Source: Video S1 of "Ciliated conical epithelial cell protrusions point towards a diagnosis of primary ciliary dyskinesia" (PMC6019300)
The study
The authors examine ciliated nasal epithelium, brushed from the nose, from patients with primary ciliary dyskinesia (PCD, an inherited disease of motile cilia), patients referred for testing in whom PCD was excluded, and patients with asthma or cystic fibrosis. They compare the shape of the apical surface of ciliated cells, and also use electron microscopy and air-liquid interface culture.

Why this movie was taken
It illustrates the light microscopy used to score epithelial edges. Living human epithelium was viewed with a 100x oil immersion lens and a high-speed video camera; no stain or fluorescent marker is described. Two clips follow one another. The first is from a patient whose cilia lack inner dynein arms and have disorganised microtubules (called a radial spoke defect), shown in real time. The second is a closer view; its ciliary defect and playback speed are not stated, but a printed label says PCD. White arrows mark places of interest. No clock or scale bar is visible in the supplied frames.

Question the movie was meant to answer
What shape is the ciliated surface of the epithelial edge, does it differ between neighbouring cells, and how do the cilia move?

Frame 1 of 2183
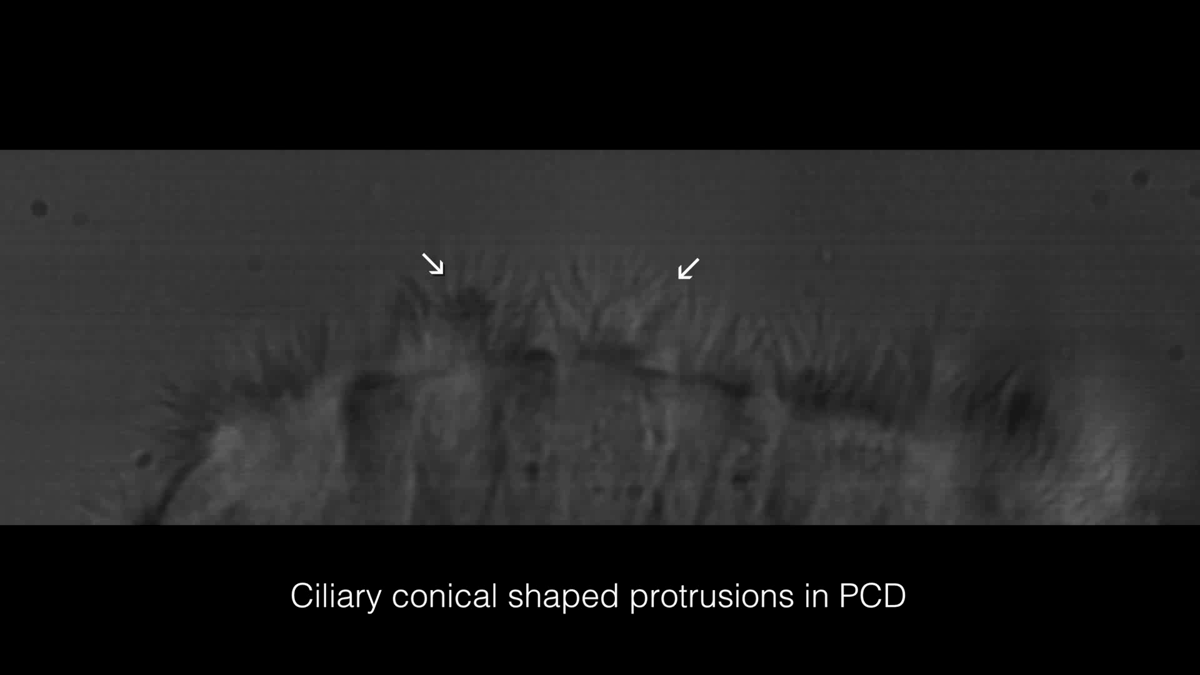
This is a strip of living nasal epithelium seen edge-on. Tall columnar cells stand side by side, and their apical faces carry the cilia. In healthy airway, each such cell bears roughly 200 cilia anchored by basal bodies in an actin-rich apical cortex. Dynein arms slide the microtubule doublets of each 9+2 axoneme, while radial spokes, the central pair and nexin links turn sliding into a coordinated bend that sweeps mucus along. In this patient the inner dynein arms are missing and the microtubules are disorganised, so some force and much of the control over bending should be lost. The movie asks how these cilia move and whether the surface bearing them differs between neighbouring cells.

The cells have kept their columnar form and their cilia: near-vertical borders separate the bodies, and a dense apical band, probably basal bodies and cortex, lies beneath a nearly continuous fringe. Cilia lean in different directions, some crossing or fanning apart, rather than sharing one posture. At the arrows they stand in raised tufts, which the printed label calls conical protrusions, yet the apical band below looks only gently uneven. Bulging cell apices or converging cilia could both give this outline. One frame cannot show beating.

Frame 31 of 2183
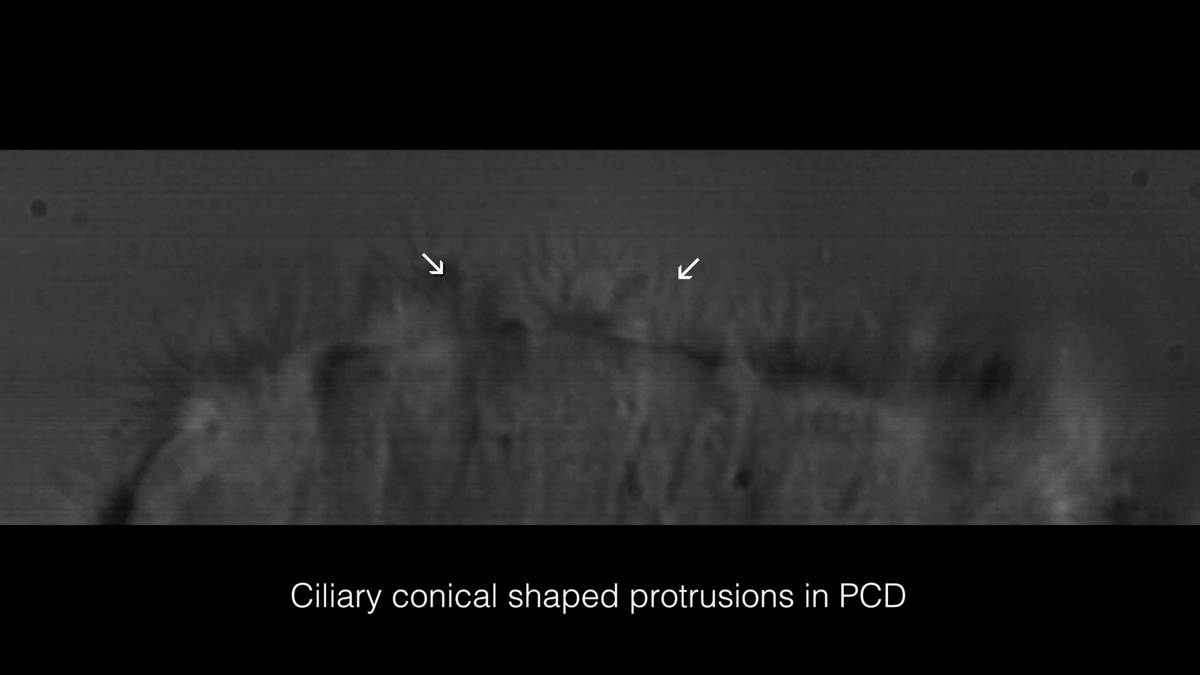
The cilia are motile: at the free edges and in the unmarked fringe, their lean and grouping change from moment to moment, while the fringe as a whole keeps its disordered look and no shared sweep passes along it. Outer dynein arms, probably still present in this patient, could drive such movement without inner arms. In other work, axonemes with this defect often beat stiffly with reduced amplitude, but these samples are too sparse to measure beat frequency or amplitude.

The marked tufts hold their outline while cilia shift, then travel with their cells when the whole strip moves sideways and loses focus late in the interval. That makes a passing beat phase an unlikely explanation. Under the first tuft, a pale dome rises above the neighbouring apical band and carries cilia, favouring a bulging apex there, although a cell lying behind could look similar. The strip's shift probably reflects drift or stage movement, not cell shape change.

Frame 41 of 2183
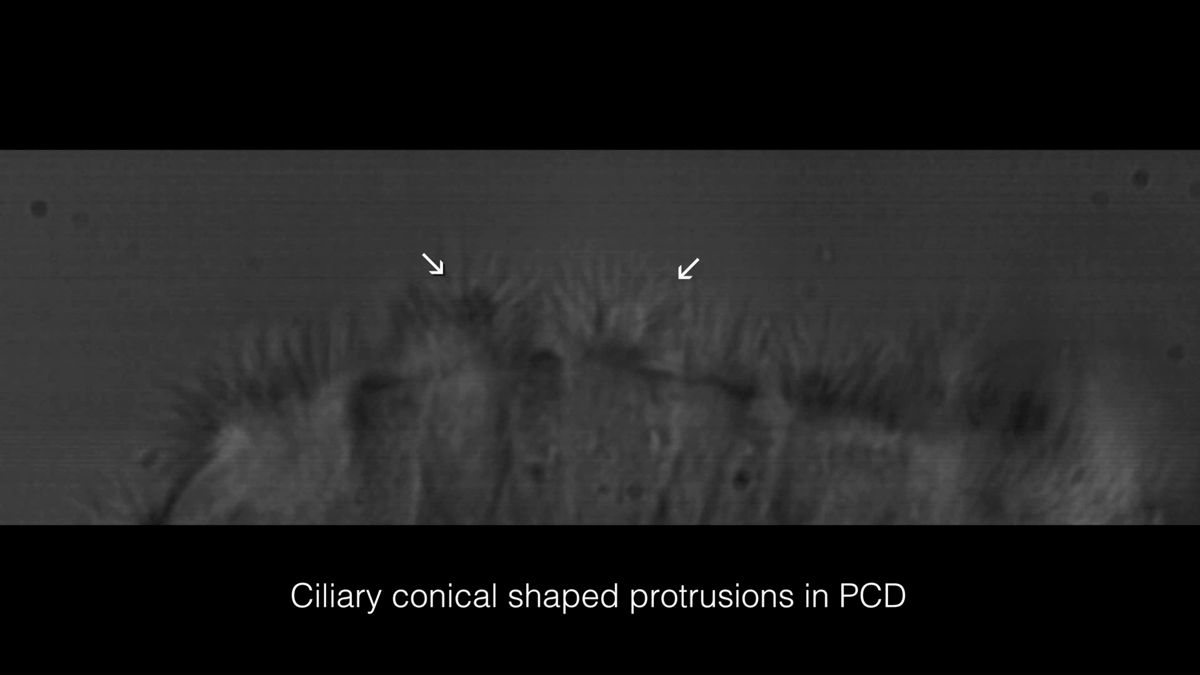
The epithelium moves as one piece early in the interval and then nearly stops, while refocusing makes individual cilia clearer. Cell borders, apical band and tufts move together, so this is still bulk displacement, not cells changing shape. Once the strip settles, cilia keep changing lean and grouping by small amounts, including on the end cell beyond the first tuft, which shows active bending rather than carriage by the tissue. Neighbouring groups still share no obvious sweep, as expected if bending control is impaired, though these few samples cannot establish coordination.

The sharper view strengthens the case for raised apices. The pale dome under the first tuft persists, and cilia near the second arrow radiate around a smaller pale mound above the dark apical band. Cilia converging from a flat surface would probably not splay this way. But the band continues beneath both mounds, so ciliated cells lying behind the edge could still produce this outline. Flatter neighbouring apices suggest that shape varies from cell to cell.

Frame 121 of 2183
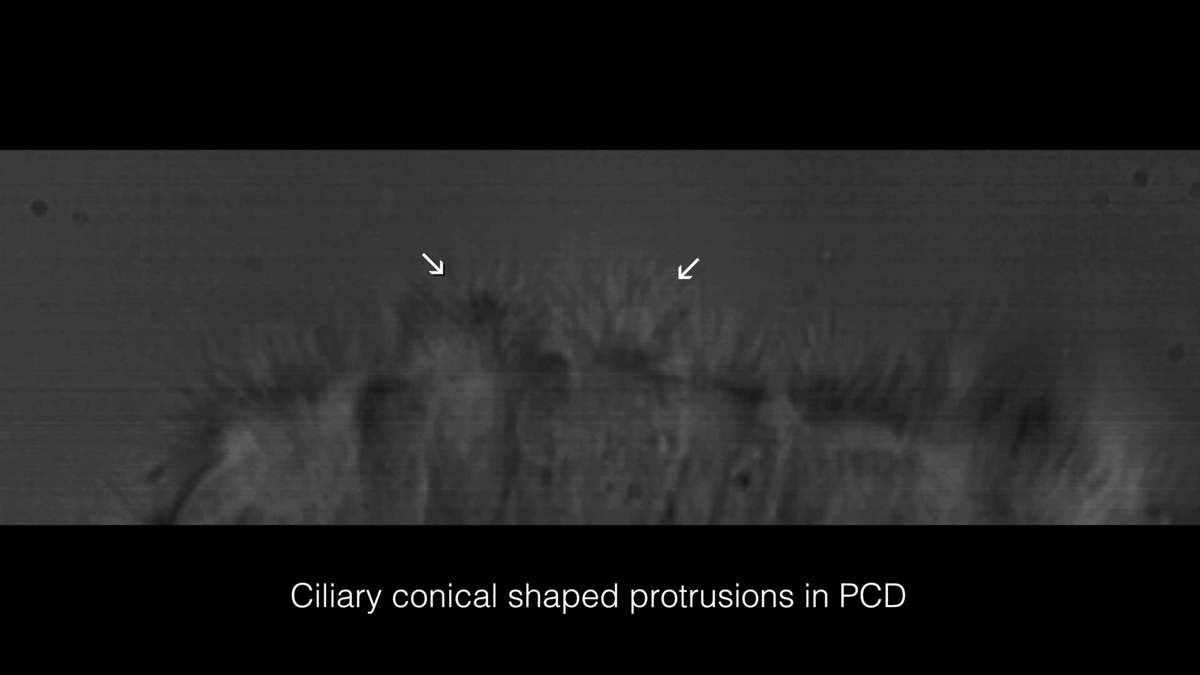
The cilia keep moving while the cells beneath them hold their shape. On the rounded end cell, the fringe alternates between clearer, more upright groups and blurred or tilted ones, yet its apex and side wall keep their outline. The bases stay in place relative to that apex, so the shafts are bending. Their excursions look small and neighbouring groups still show no shared sweep, which would fit weakened bending without inner arms and with disordered microtubules, though sparse sampling could hide part of each stroke.

The strip itself shifts slightly one way and back, and focus changes by the end, so that displacement is not cell remodelling. In this last view, the pale dome at the first arrow looks more continuous with the columnar cell below, and the dark band across it is fainter than beside it. This moderately favours a protruding apex over a cell lying behind, although refocusing could blend two layers. The second mound still sits above a visible band, so its origin remains less certain.

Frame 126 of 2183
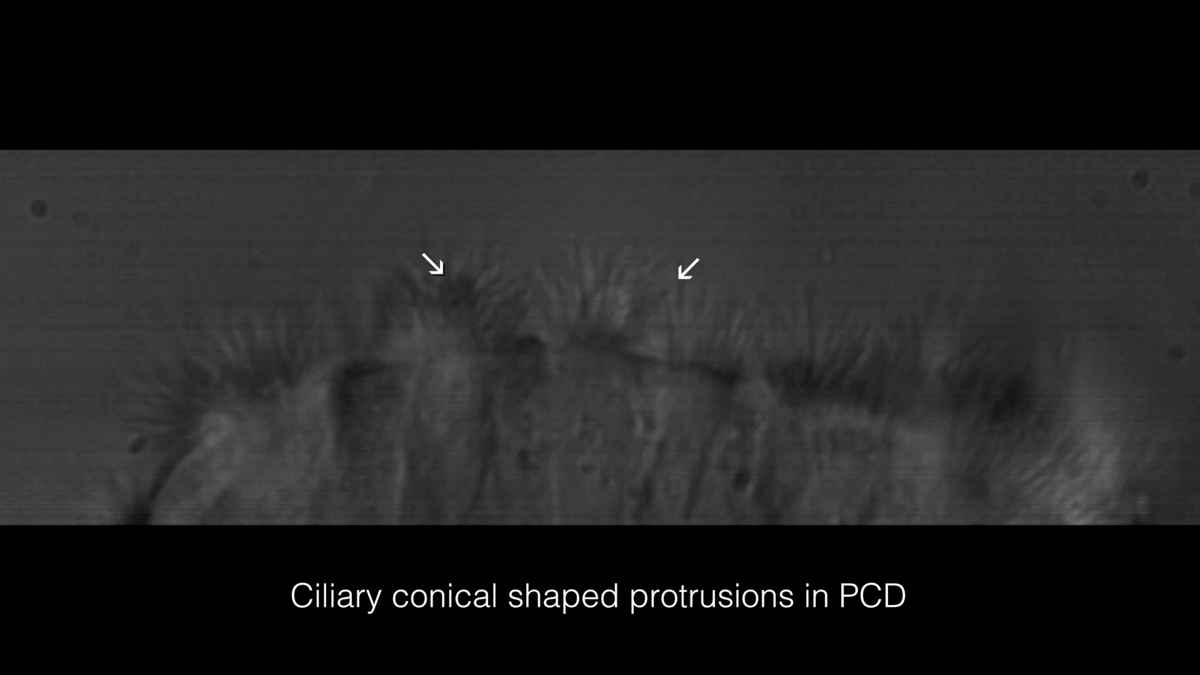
The epithelium shifts as a single sheet during this short interval. Cell borders, apical band and both tufts move together toward the rounded end cell and slightly upward, so drift or a stage adjustment is more likely than cell remodelling. The arrows do not follow the tissue, and the second now points beside its mound. Because focus changes too, altered cilia cannot be assigned to beating here.

Sharper focus does reveal the ciliary arrangement. Cilia fan around the dome at the first arrow, and its pale interior still runs into the column below, with only a faint band across it. This again supports a protruding apex. The second mound keeps a dark band beneath its splayed cilia, so a cell lying behind remains possible. At the far end, fine oblique striations emerge, probably cilia on a surface curving out of the edge-on plane. That fold shows how tissue curvature could mimic a protrusion.

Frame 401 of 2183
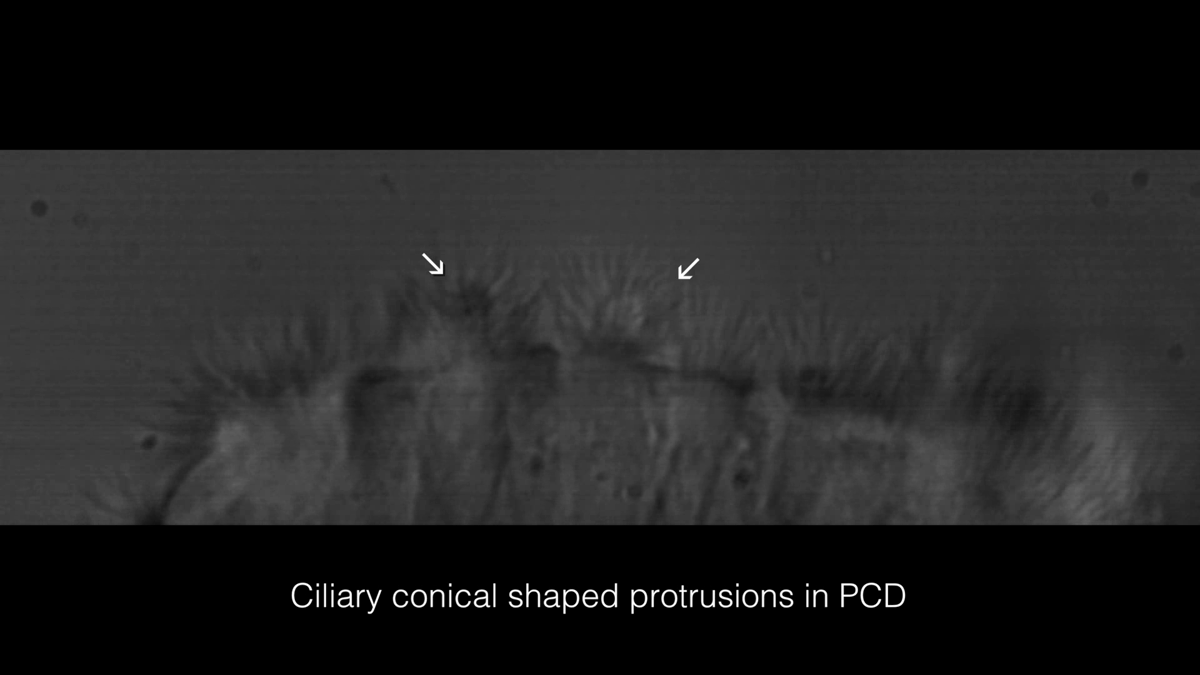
The cilia keep bending on a surface whose shape holds over this longer interval. On the rounded end cell, groups of shafts switch between upright and tilted, at times clumping before separating again, while the bases stay along the same curved apex. Adjacent groups again show no common posture or travelling sweep, consistent with sliding force that is poorly converted into an ordered stroke. Samples this far apart cannot give beat frequency or rule out coordination between them.

Both tufts persist through these ciliary changes, through small back-and-forth shifts of the whole strip and through one brief, larger jolt near the start, so they are stable features of the tissue edge rather than a beat posture. Their cause is less settled than I suggested: a dark line now crosses beneath the first dome more distinctly, making a ciliated cell behind the edge more plausible again, although a focus change could also reveal it. The second mound still fans its cilia above a dark band, while flatter neighbours keep their lower profile.

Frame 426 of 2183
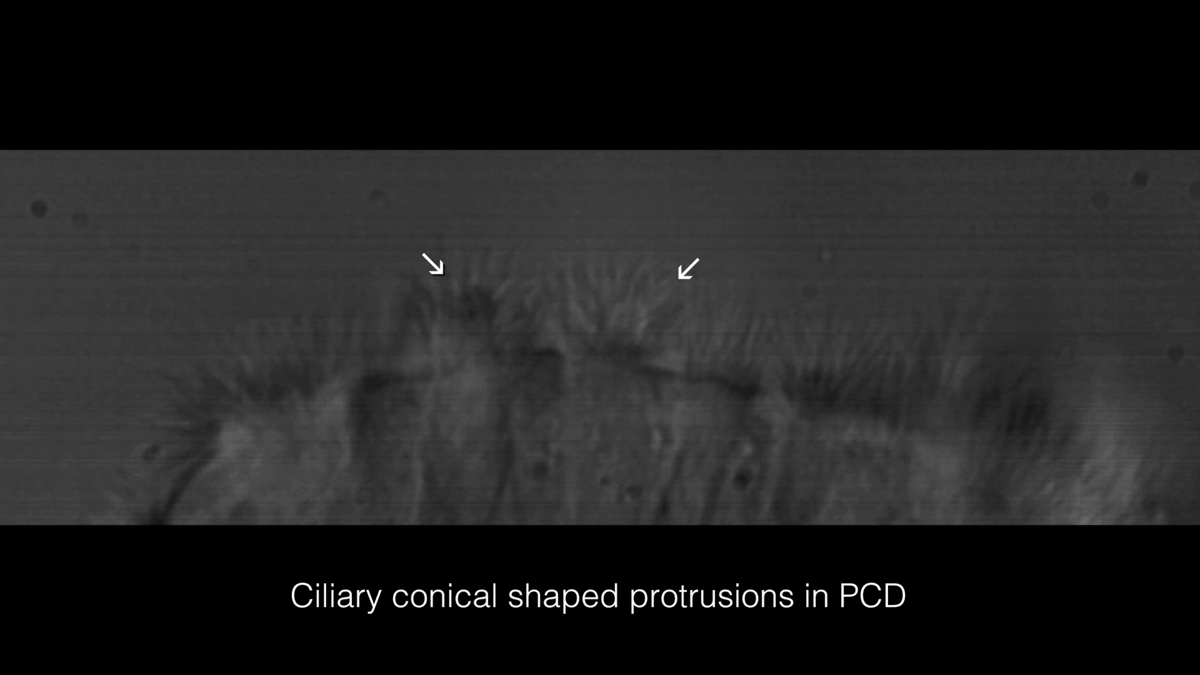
The cilia on the rounded end cell bend reversibly: an upright, separated group blurs and tilts, re-forms as distinct shafts, then blurs again by the end, while the apex and side wall beneath hardly move. This recurring posture over a nearly still cell is the clearest sign so far that the axonemes themselves generate the motion, presumably through the remaining outer dynein arms. The interval between the two clear postures should not be read as a beat period, because whole strokes could fall between samples.

A small dark particle beside this cell's outer fringe jiggles but stays close to it. If it is free in the fluid, the cilia stir it without carrying it away, as expected from poorly shaped strokes, but it may be stuck to cilia or mucus.

Both marked tufts keep their domed outlines and splayed cilia, with dark bands still beneath them, so this interval does not settle whether they are protruding apices or cells behind the edge.

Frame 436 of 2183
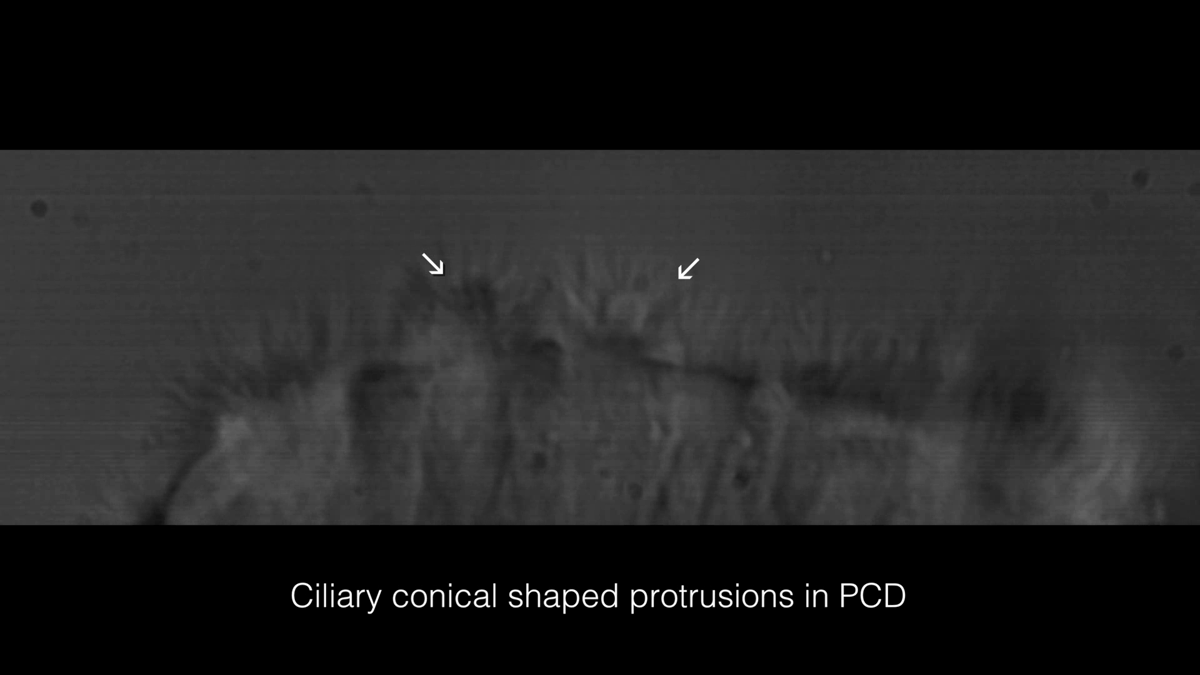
The epithelium is jolted as one sheet: it jumps toward the rounded end cell and upward, blurs, then returns past its earlier place and settles close to it. Borders, apical band and both tufts share this excursion, too abrupt and reversible for cell remodelling; a stage bump, refocusing or a cut in the recording is likelier. Blurred oblique cilia at the far end follow the same focus loss, so their disappearance is not evidence of beating.

The tissue returns with its profile intact, so the tufts are durable features. The dark line beneath the first dome is again weaker where pale interior runs into the column below, so its earlier prominence was probably partly focal. That modestly favours a protruding apex. Cilia on the second mound look more clumped and its pale interior stands out more, but the band persists beneath it. Bending or refocusing could explain the clumping, and a cell behind the edge remains possible.

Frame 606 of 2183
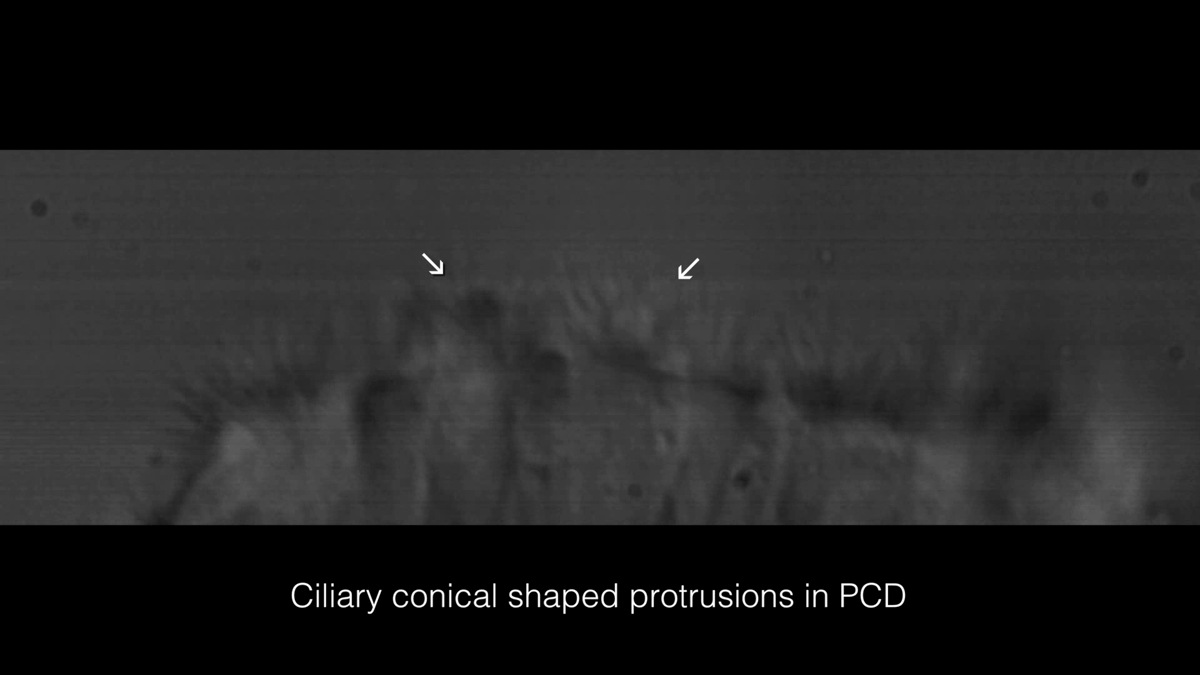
The cilia keep bending with little ordered progress while the cells below hold their form. On the rounded end cell, groups of shafts spread upright, lean together into a dark clump and separate again, yet their bases stay on the same apex, and no shared sweep passes to neighbouring groups. At about frame 573 the strip snaps back to where it stood at the start of the movie, and the cell bodies then match the opening frames again. The recording has restarted after about 572 frames, so only what precedes the snap is new evidence about the cilia, and the tufts' persistence beyond it is a repeat.

By the end, cilia fade across the strip because the brief jolt seen early in the movie recurs and throws it out of focus; the cilia have not stopped or been lost. Before the restart, both raised tufts outlast the ciliary changes. Beneath the first dome, a dark line arches across above a pale, rounded cell top, then disappears when focus is lost, leaving dome and column looking continuous. I leaned too far toward a protruding apex: this could equally be two cells overlapping in depth. The second mound keeps its band and remains unresolved.

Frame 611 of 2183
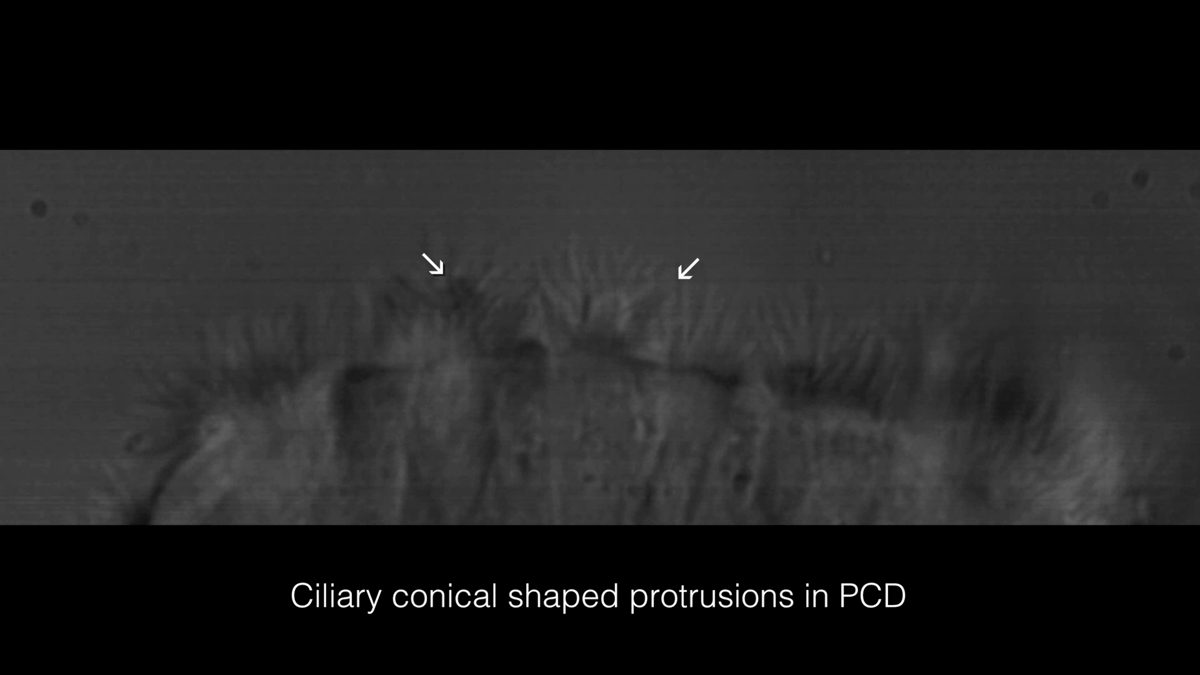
The cilia come back into view still anchored on the same cells, confirming that their fading at the last sample was loss of focus, not arrest or shedding. The whole strip moves toward the rounded end cell and upward in one abrupt step, as borders and both tufts shift together. Because the recording has restarted, this is the same brief jolt that displaced and blurred the strip at about frames 31 to 37, seen at slightly different moments. It is neither a second disturbance nor cell remodelling, and changed ciliary postures across it cannot be counted as beating.

Sharper focus resolves the dark clump on the first dome into separate shafts, and cilia on the second mound into a fan, so clumped cilia alone do not make these raised outlines. A dark line caps the column beside the first dome but fades across its pale base, leaving overlap in depth possible; the second keeps its band. The particle beside the end cell travels with the tissue, consistent with sticking to cilia or mucus, although fluid moving with the sample would carry it too.

